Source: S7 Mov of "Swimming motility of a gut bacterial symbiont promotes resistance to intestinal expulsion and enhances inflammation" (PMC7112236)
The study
The authors colonise germ-free larval zebrafish with a fluorescent gut Vibrio strain, image the bacteria in the live, anaesthetised host by light sheet microscopy, and test what swimming motility and chemotaxis do in the intestine.

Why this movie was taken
The bacteria lack cheA2, a kinase gene needed for chemotaxis, but carry a switch that expresses cheA2 when the drug aTc is added. They colonised the gut with the switch off; aTc was added to the medium at time zero. All cells constitutively express dTomato; switched-on cells also express sfGFP. The movie is greyscale and the channel shown is not stated. Host tissues such as yolk, swim bladder and ventral skin can autofluoresce. Part one: time lapse of one fish, each frame a maximum projection through the full intestinal volume, stitched from several fields; clock in hours, scale bar 200 µm; frame interval not stated. Part two: real-time movie of the foregut of a different fish about 6 h after induction; clock in seconds, scale bar 50 µm.

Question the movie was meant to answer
Does inducing cheA2 in an established gut population change the bacteria's distribution, grouping or movement, and if so, when and where?

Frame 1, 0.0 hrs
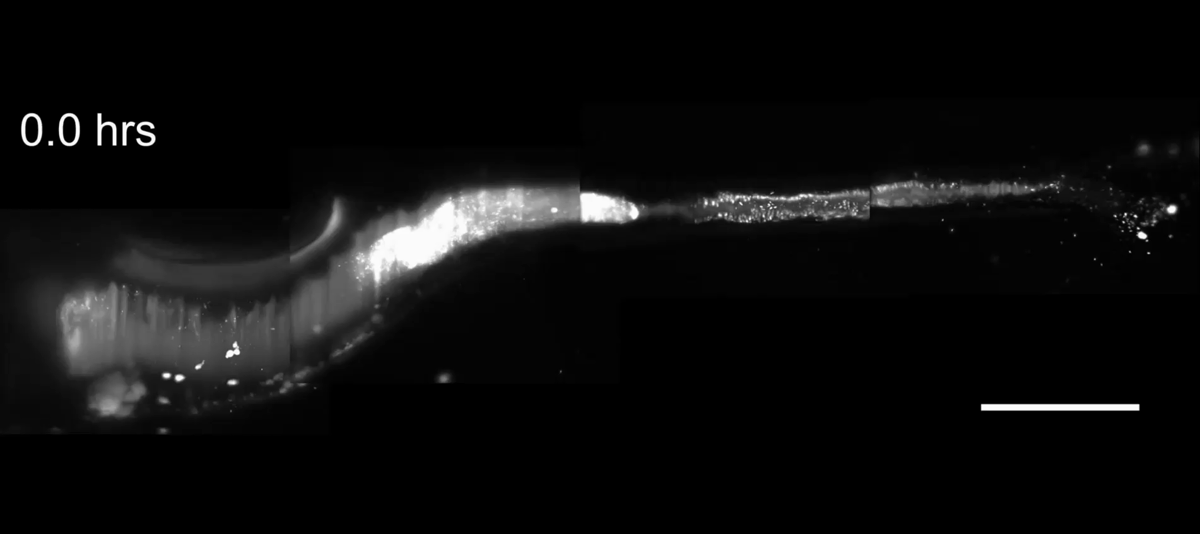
The system is a living larval zebrafish gut holding a single bacterial strain. The gut runs from the wide foregut bulb, beneath the swim bladder, through the narrowing midgut to the vent. Its muscular wall contracts rhythmically, and in other larvae contraction waves travel both tailward and headward (PMC8821699), with contents eventually lost through the vent, so residents must outgrow or resist expulsion. In other bacteria, CheA kinases pass receptor signals to CheY, whose phosphorylation sets flagellar reversals. Cells lacking cheA2 should therefore still be able to swim but not steer. Adding aTc now tests whether restored chemotaxis can reorganise an established population.

At time zero the population is clumped and displaced tailward. Dense, saturated masses fill the gut where the bulb tapers into the midgut, and another mass with a rounded rear end sits further along. That mass is cut off abruptly at a stitching seam, probably because gut contents moved between fields, so its true extent is uncertain. The bulb has only a dim haze, scattered points and a weakly bright, folded patch at its front, without the dense swarm that wild-type Vibrio forms there in the same study. With the switch just triggered, the bright signal is most likely constitutive dTomato. Spots below the bulb are probably skin or yolk autofluorescence, and points lining the hindgut could be bacteria or host cells. A still projection cannot show whether any cells are swimming.

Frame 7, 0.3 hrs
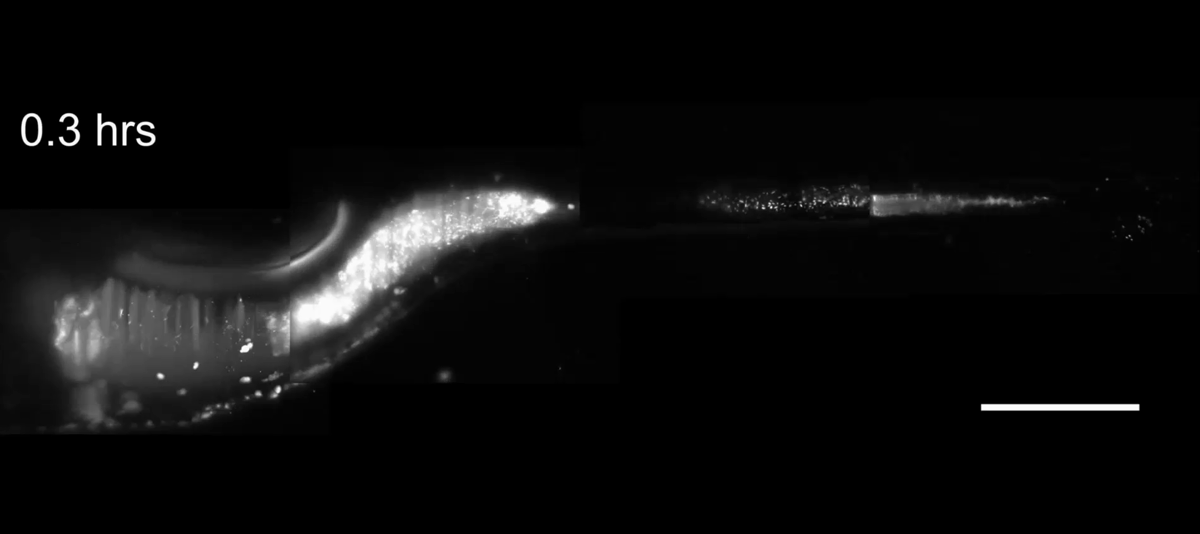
The gut contents probably shifted headward as a body. The main bacterial mass now reaches the rear of the bulb. Its tail end, which lay beyond the seam at time zero, now tapers to a point just before it, so both ends lie roughly 100 µm further forward. The mass is also looser and more granular, with clumps and small bright points spread along the tube instead of one saturated plug.

Wall contractions are the likeliest cause, since in other larvae contraction waves can run headward as well as tailward (PMC8821699). Points along the hindgut and around the vent dim together by more than half, so this need not be expulsion: the fish or gut may have shifted relative to the imaged volume. Twenty minutes is too short for growth to explain the movement of the mass, and probably early for aTc to enter the gut and for enough CheA2 to be made, though early swimming cannot be excluded. Most of the bulb remains sparse, so this is not yet evidence of restored chemotaxis.

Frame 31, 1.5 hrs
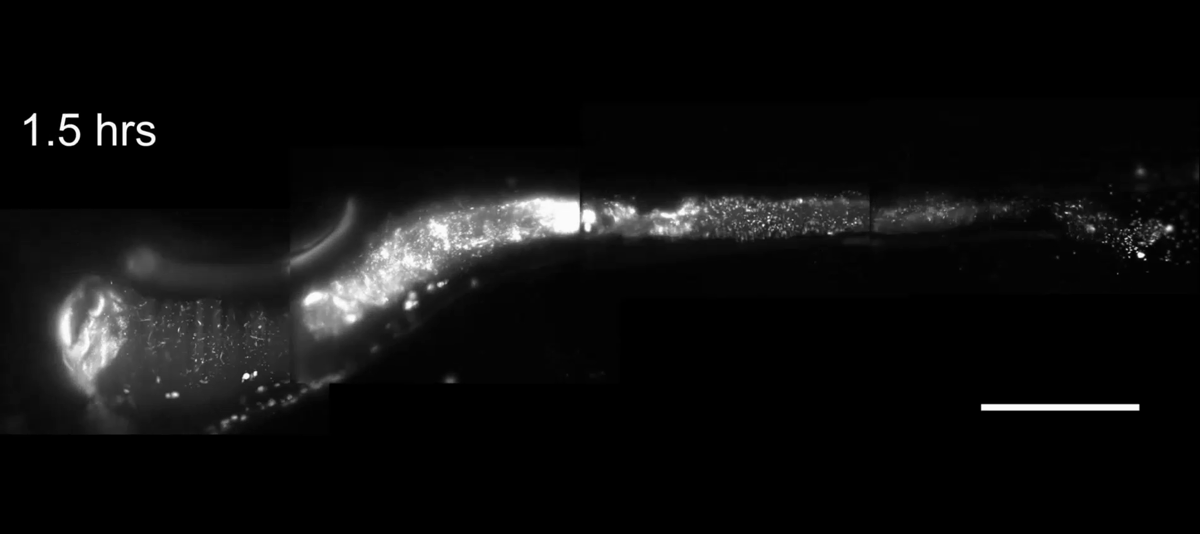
The population is beginning to disperse, and bacteria that are probably swimming appear in the bulb, which was nearly empty of them. Separate points there roughly double between 0.3 and 1.2 hours, and by 1.2 to 1.5 hours some are drawn out into curved and winding traces. Cells that move while the volume is scanned would leave such traces; gut movement or short chains of cells could look similar. Meanwhile the main mass becomes patchier, resolving into clumps among many small points. This timing is plausible for newly made CheA2 letting cells steer forward, but mutants can probably swim too, and contractions shedding loose cells, or growth of residents, could add points.

The mass itself is not advancing: by 1.5 hours its head end has drawn back from the bulb and its dense tail end has pushed into the midgut, probably carried by gut flow. The folded patch at the front of the bulb has spread into a rounded area and brightened at each step since time zero; it may be bacteria collecting there or autofluorescent host tissue. The points and clumps near the vent are visible again from 0.6 hours in the places they held at time zero.

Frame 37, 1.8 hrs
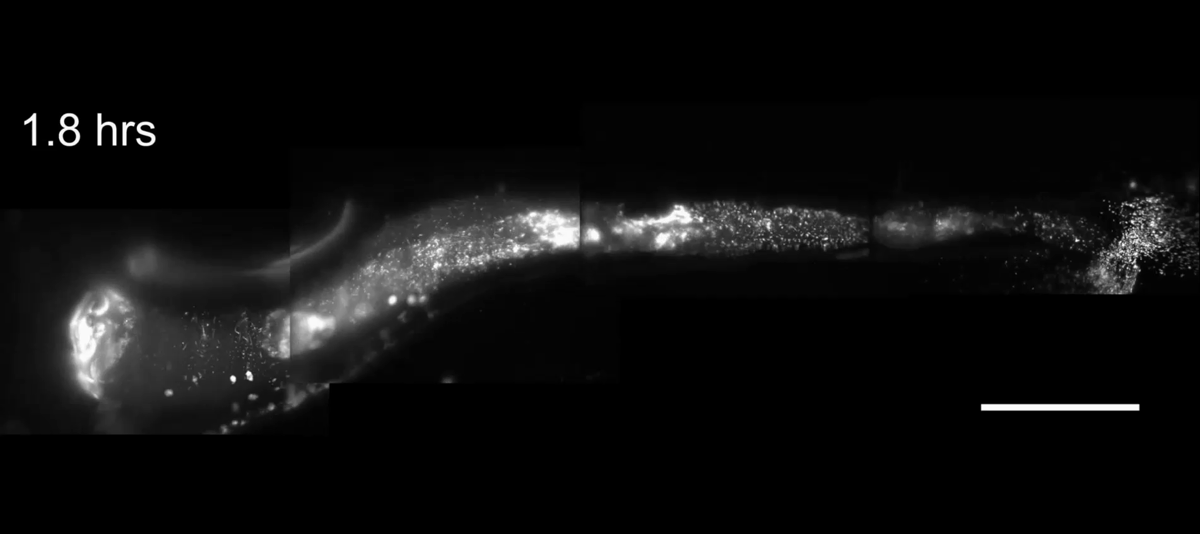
The gut has probably just expelled part of its population while the remaining mass loosens into separate cells. Between 1.5 and 1.8 hours a dense cloud of hundreds of bright points appears around the vent and spreads beyond the line of the gut tube, as discharged bacteria would. Over the same interval the saturated plug in the midgut shrinks and the mass ahead of it dims, consistent with wall contractions moving material out, although where the expelled cells came from cannot be traced.

Behind the bulb, the large clumps give way to many resolvable points, some in the previously dark upper part of the tube. Restored chemotaxis could be freeing cells from aggregates, but mixing and stretching by the gut wall could do this too. The front of the mass has moved roughly 40 µm back into the bulb, while scattered cells further forward have become fewer, so steady forward colonisation, which I suggested at 1.5 hours, is not yet established.

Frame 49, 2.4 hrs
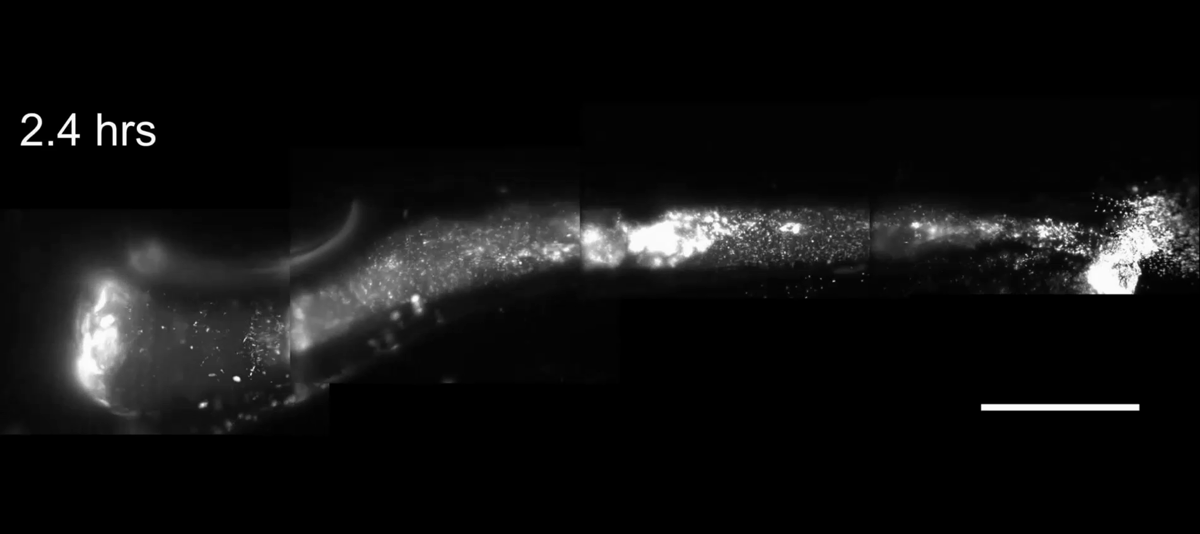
The gut is sorting its residents: clumps are carried tailward and packed in the midgut, while mostly separate cells remain ahead of them. By 2.1 hours the bright clump at the end of the bulb's taper is gone, and two compact masses joined by a narrow neck lie just behind. By 2.4 hours the rear one is larger and saturated. Wall contractions gathering aggregates probably explain this, since growth is too slow. The dense plug has thus re-formed, so the loosening I described at 1.8 hours was not gut-wide.

Ahead of it, fine points and haze now fill nearly the whole tube width, and a few points and short streaks persist in the bulb. This fits newly chemotactic cells leaving aggregates, but clump removal alone could leave the same residue.

The cloud at the vent persists and gains a saturated mass between 2.1 and 2.4 hours, probably another discharge. The patch at the front of the bulb stays in place but keeps growing, and its saturated core has expanded since 1.8 hours. Steady growth favours bacteria accumulating there over fixed tissue autofluorescence, while gut movement carries other aggregates to and fro.

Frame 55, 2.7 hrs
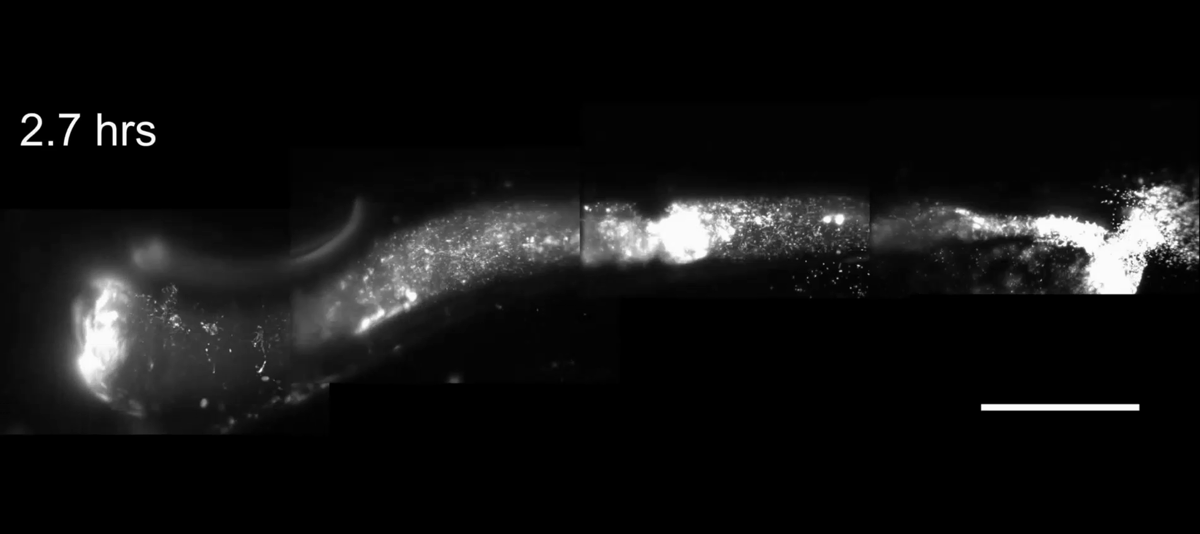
The hindgut is filling with bacteria while the midgut still holds its plug. In the last 100 µm or so before the vent, cells that were separate points at 2.4 hours now form a nearly solid column continuous with the enlarged mass at the vent. Eighteen minutes is probably too short for growth alone, so gut movement likely packed them, either from upstream or, more speculatively, by drawing discharged material back in. The plug has become more compact and shifted roughly 40 µm tailward, so it is not obviously the source.

The few bacteria in the bulb again appear as winding, beaded traces, as some did by 1.5 hours. Cells moving while the volume was scanned would leave such traces, so a small swimming population probably persists there; gut movement or short chains of cells could look similar. Mutants could swim too, so this would not establish chemotaxis. Most of the bulb remains sparse, but the saturated patch at its front has grown by more than half, from about 950 to 1,600 µm². An elongated clump along the lower edge of the taper shows that aggregates persist.

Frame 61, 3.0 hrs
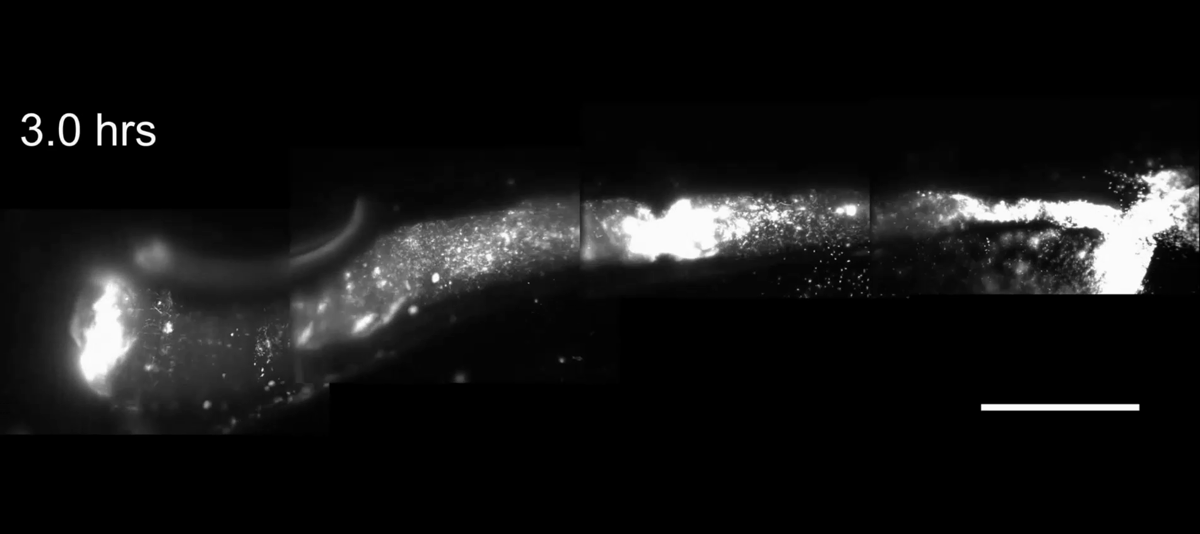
The front of the bulb is filling with bacteria: its saturated patch doubles in these 18 minutes, from about 1,600 to 3,400 µm², in the place where wild-type Vibrio forms its dense foregut mass in the same study. Autofluorescent tissue would not be expected to brighten like this. Rapid recruitment of cells fits, with growth and, if that channel is shown, brightening sfGFP as possible contributors. Behind this patch the bulb still holds only sparse bands of points with a few traces.

The hindgut also keeps filling, from the vent end headward. The solid bacterial column has roughly doubled to about 200 µm, covering the stretch that at 2.7 hours held only a thin strand and haze, and it stays continuous with the mass at the vent. The midgut plug has not been spent to supply it; that plug has lengthened by roughly half, and the gut between the two is still comparatively dim. This is consistent with material drawn in from the vent by headward contractions, although entry by swimming cells or brightening could contribute.

Clumping therefore persists in the midgut, which argues against gut-wide dispersal three hours after aTc. The enlarged plug has probably gathered nearby cells, since growth alone is too slow.

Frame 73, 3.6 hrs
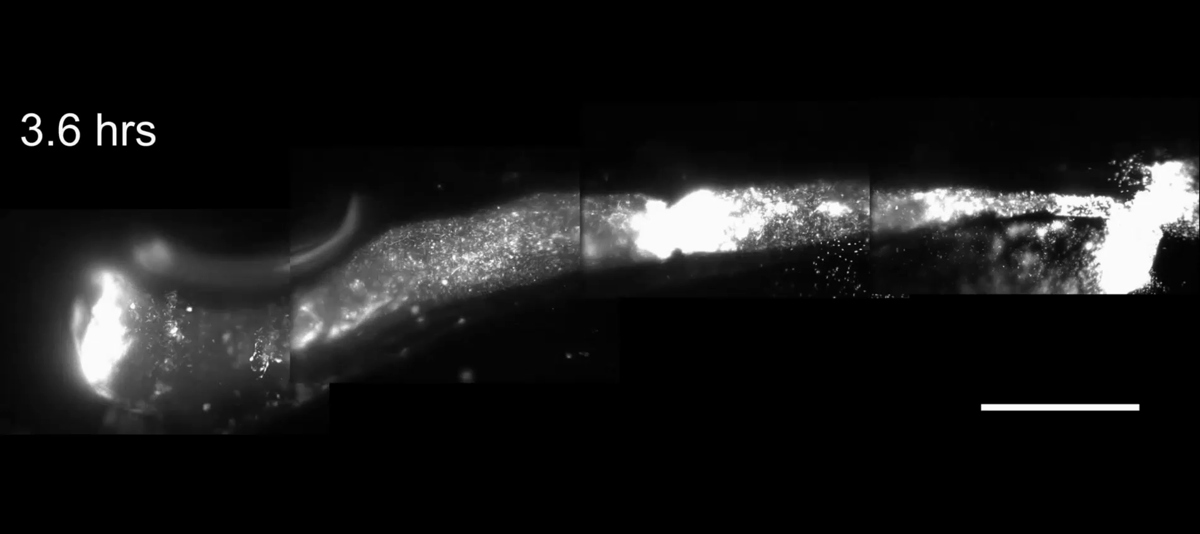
The population is becoming more finely dispersed behind the bulb, while the midgut stays aggregated. Over these 36 minutes most of the larger clumps in the tapering gut disappear, leaving dense fine points across the tube and a narrow band along its lower edge. Unlike at 2.4 hours, no matching clump is seen leaving for the midgut, which modestly favours cells separating from aggregates, as restored chemotaxis might cause, though mixing by the gut wall remains possible.

The midgut plug persists, and the gut just behind it holds more bacteria, many as short curved traces that could be swimming cells or closely packed ones. In the hindgut, the front of the column advances about 50 µm headward and widens, while the stretch beside the vent thins into separate points by 3.6 hours. This supports headward transport there. In the bulb, points spread out at 3.3 hours, then return to sparse bands with winding traces, so these cells come and go. The saturated mass at the bulb's front, by contrast, enlarges by roughly a quarter and keeps its place, so colonisation there is sustained.

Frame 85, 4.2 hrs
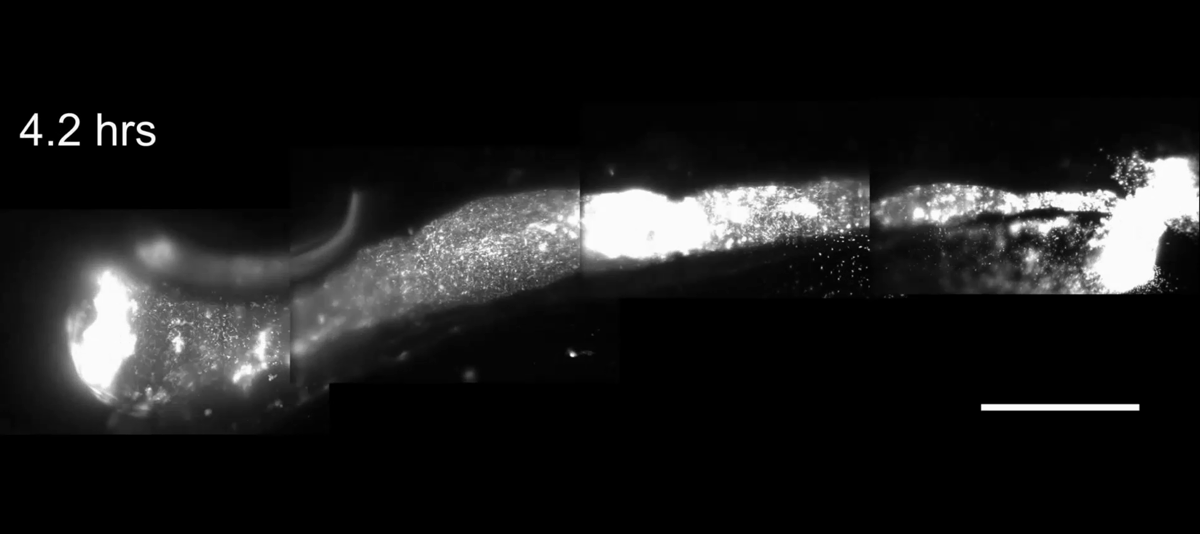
The gut appears to have shifted its contents headward, bringing more bacteria into the bulb. The midgut plug barely moves until 3.9 hours, then by 4.2 hours its visible head end lies roughly 60 µm further forward, against the stitching seam, with new clumps just ahead of it. Over the same interval the narrow band along the lower edge of the taper fades while a bright clump appears at the rear of the bulb, probably displaced the same way. Such joint movement of aggregates points to wall contractions rather than individual swimming.

The bulb now holds about twice as many separate points, spread across its width. That rise and more winding traces are already present at 3.9 hours, before the plug moved, so the headward shift cannot explain all of it; swimming cells, growth or another flow could. The saturated mass at the bulb's front also enlarges by about half over these 36 minutes. Persistence of the separate cells will be the test of whether they hold their place. The plug stays saturated, so midgut aggregation has not been undone. In the hindgut, the column's front becomes more granular while the strand toward the vent thickens, suggesting continued mixing.

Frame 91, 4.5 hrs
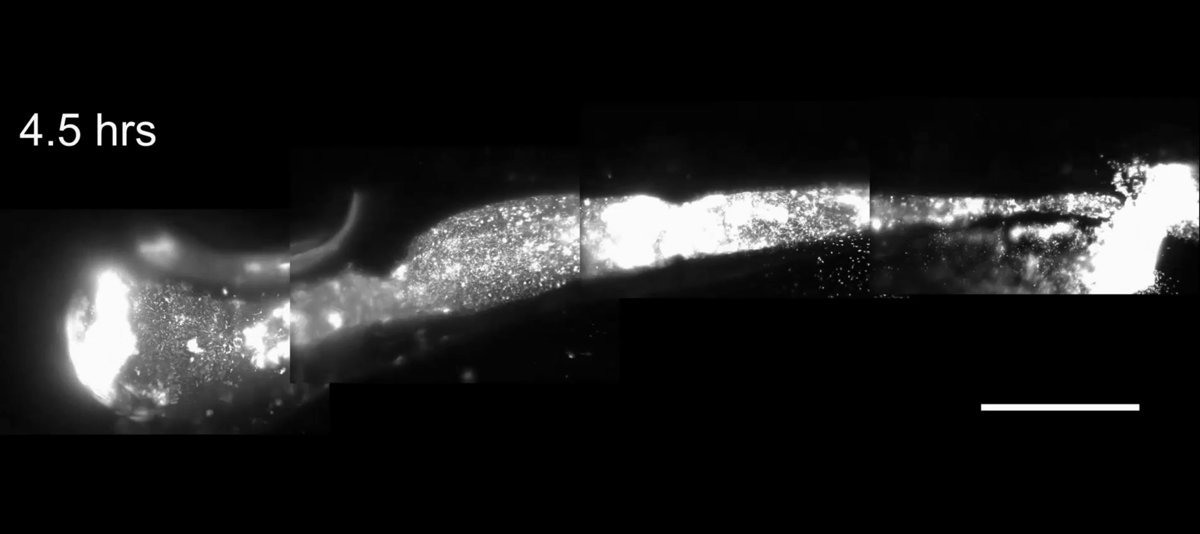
The gut wall is probably contracting just behind the bulb, dividing the foregut contents from those of the midgut. Here the tube narrows by roughly a third, with a sharp notch in its upper side. The dense fine bacteria that began in this taper at 4.2 hours now start roughly 35 µm further tailward, filling a rounded, swollen segment.

Ahead of the constriction, aggregates have enlarged into a cluster at the rear of the bulb, with another round clump just behind it. They were probably squeezed together from nearby gut, although their source cannot be traced. The separate cells persist in the bulb beyond the headward shift I described at 4.2 hours, so they modestly pass that test, but gut flow could still be retaining them.

The midgut plug has drawn back slightly, and the gut behind it holds more bacteria while the broad front of the hindgut column has thinned. Headward transport from the hindgut would explain both. Aggregation thus persists 4.5 hours after aTc.

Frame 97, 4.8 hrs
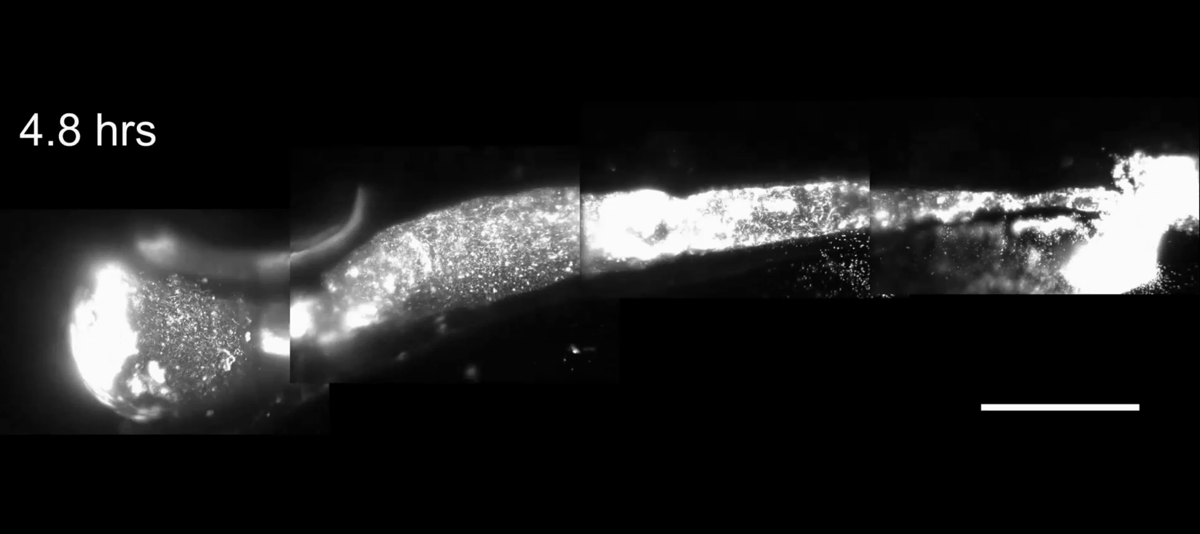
The constriction behind the bulb has relaxed, and the gut there has refilled with bacteria. The notch is gone, and dense fine points now reach roughly 100 µm further headward, below the swim bladder. Such a rapid advance of a whole body of cells, clumps included, suggests flow into the reopened segment, though swimming may add to it. A new narrowing, holding compact bright aggregates, now separates this segment from the bulb, so the contraction may have travelled headward or a second one begun. The cluster at the bulb's rear has probably been squeezed into that neck.

The bulb's separate cells look at least as dense as before, with winding traces, so they are still being retained through another contraction. The bright bulb front has broadened and a clump has appeared beside its lower end; this favours bacteria collecting there over fixed autofluorescence, without proving it.

The midgut plug's rear half has become granular while its head end stays saturated, so loosening there is only partial and could reflect mixing or cells leaving.

